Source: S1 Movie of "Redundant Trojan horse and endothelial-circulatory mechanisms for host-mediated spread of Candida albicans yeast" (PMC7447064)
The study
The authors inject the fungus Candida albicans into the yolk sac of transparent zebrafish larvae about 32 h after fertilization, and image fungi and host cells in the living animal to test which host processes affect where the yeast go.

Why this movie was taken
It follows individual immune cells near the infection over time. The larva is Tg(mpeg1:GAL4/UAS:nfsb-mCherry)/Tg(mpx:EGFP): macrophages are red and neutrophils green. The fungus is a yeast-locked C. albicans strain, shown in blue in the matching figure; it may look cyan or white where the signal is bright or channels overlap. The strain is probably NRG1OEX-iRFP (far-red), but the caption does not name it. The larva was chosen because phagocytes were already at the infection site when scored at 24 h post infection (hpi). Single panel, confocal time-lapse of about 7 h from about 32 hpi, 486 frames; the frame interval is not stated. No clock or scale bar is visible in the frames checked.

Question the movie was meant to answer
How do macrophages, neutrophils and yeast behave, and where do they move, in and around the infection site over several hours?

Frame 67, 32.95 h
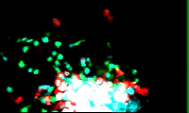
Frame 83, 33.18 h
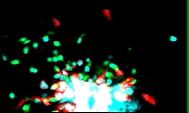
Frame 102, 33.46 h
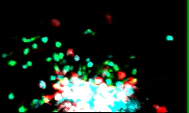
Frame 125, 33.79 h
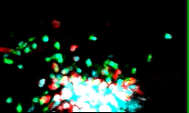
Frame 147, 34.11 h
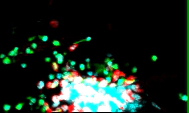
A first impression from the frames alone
A yeast-positive neutrophil arrives suddenly, creeps in one direction for almost an hour, then vanishes between frames. Seen: an EGFP- and yeast-positive cell appears at about 33.10 h, shifts slowly and consistently by about a body length through 33.99 h while a distant macrophage hardly moves, and is gone one frame after 34.01 h. A similar cell was swept through at 32.66-32.76 h, also after a slow slide. Established: neutrophils can arrest and crawl on vessel walls before release or extravasation. Inference: this could be arrest, intravascular crawling and release of a loaded neutrophil, which would let yeast travel in stages by blood. The earlier notes describe it mainly as parked, so the steady creep adds to them.

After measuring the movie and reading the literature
Yeast-laden neutrophil stalls in flow, then leaves
In one infected fish larva, one cell that looks like a yeast-carrying neutrophil entered the view suddenly, stayed almost still for about 55 minutes while slipping about one cell-width downstream, and was then swept away.

What cannot be shown comes first. S1 has no vessel marker and no brightfield, so a vessel, a position inside it and adhesion are inferred. Yeast are not resolved singly in a cell six pixels wide.

The event itself is real. A cyan cell is clipped by the border at frame 76, present until 140 and gone at 141. It slides 7 px in seven frames, creeps 4.9 px over 55 frames, then jumps and is lost. The creep is smooth and its x component is not shared by any landmark measured; the colony's right edge shows a similar y shift, so the y component is less secure. At about 0.1 um/min it is better called arrest with slip than crawling. Scale and frame interval are approximate.

Five passages use this lane in the whole movie: two cyan and three red. One stalls for about 55 min, one cyan cell for four frames, and the red ones for one to three. The creep points within 13 degrees of the earlier cell's sweep and of its own release. Flow is therefore the likely cause.

Colour: yeast is drawn cyan, so it adds equally to green and blue. The cell has a green excess of 20-49, against 80-118 in yeast-poor neutrophils and about zero in red yeast-loaded cells. It is probably a neutrophil rich in yeast signal. Bleed-through is unlikely but not excluded, since most neutrophils here are cyan early and blue falls with time.

In S2, a green yeast-positive cell and a white one move together below the notochord; the white one leaves at frame 85, the green one pauses for about 17 frames, moves on and is lost by 114. I had first joined the white cell's earlier frames to that track; this is corrected. The green cell sometimes stepped back, and a second S2 cell stood still for about 5 min. These were picked, not counted from all cells. Isolated one-frame appearances were commoner in S2 than in flow-blocked S12 (for example 6.9-9.4% against 0.4-3.5% of green detections), but scale and density differ, and S1's own strip gave only 1-3 of 91.

Fig 2A contains this cell without marking it, and Fig 2C describes a macrophage that stops and rolls. Fig 5, S5 and S10 Figs do not show it. Arrest and slow rolling are established. New is one timed case in a probable neutrophil.

Best reading: flow-borne arrest, slip and release of one yeast-positive, probable neutrophil. Cause, adhesion, active crawling, cargo effect and any role in spread are untested. The cell entered from the border and moved left, so export from the colony was not seen.

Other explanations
1. Tissue or stage drift: 0.04. Against: x motion unmatched. For: right colony edge y shift is similar.
2. EGFP bleed-through counted as yeast: 0.1. For: blue follows cell shape (r 0.90-0.99) and most S1 neutrophils are cyan early (median B/G 0.63 falling to 0.28), which could also be fading or bleed. Against: neutrophils with similar total green have B 43-63, not 119-164; S12 median neutrophil B/G is 0.18 at the 50th-75th percentile range 0.07-0.64 (5, 10, 25, 50, 75, 95th = 0.05, 0.05, 0.07, 0.18, 0.64, 0.98); far-red excitation is 635 nm.
3. Neutrophil in tissue: 0.1. Against: abrupt entry and exit on the lane, rounded, about 0.1 um/min. For: no vessel marker.
4. Yeast clump or debris lodged in a vessel: 0.17. For: yeast signal dominates. Against: green excess of 20-49 at every sampled frame, against about 0 in red yeast-loaded cells.
5. Focus change: 0.03. Against: the cell is displaced at 140 before loss.
6. Active crawling toward extravasation: 0.15. Against: too slow (established knowledge), downstream, no extended shape, ends in loss. It is not excluded.

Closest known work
Nearest opened: PMC7447064 (source). Same model and a phagocyte stopping and rolling in blood; there it is a macrophage in the tail at about 46 hpi. Left as new: one timed instance in a probable neutrophil near the yolk. PMC8453019 (opened passages): reviews rolling, slow rolling, arrest and crawling, and studies CD18-deficient zebrafish neutrophils; no yeast in the passages read. PMC3401556 (opened passages): reverse-migrating zebrafish neutrophils can enter vessels; wounds, no yeast in the passages read. Abstract only: PMC6699825 (arrest in mouse venules), PMC4192594 (crawling in capillaries, S. aureus), PMC6746390 (conidia passed from neutrophils to macrophages).

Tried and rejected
Repeated frames: none. Drift as cause of the x creep: rejected. Fixed bleed-through: unlikely, not excluded. Green as pure EGFP: rejected, since yeast is cyan. Single S2 track from frame 54: rejected, two cells travel together. Vessel structure at the cell: none visible. Scripts that failed part-way: a correlation step and a second macrophage landmark. Orphan-cell test in S1 itself: low, 1-3 of 91 green.

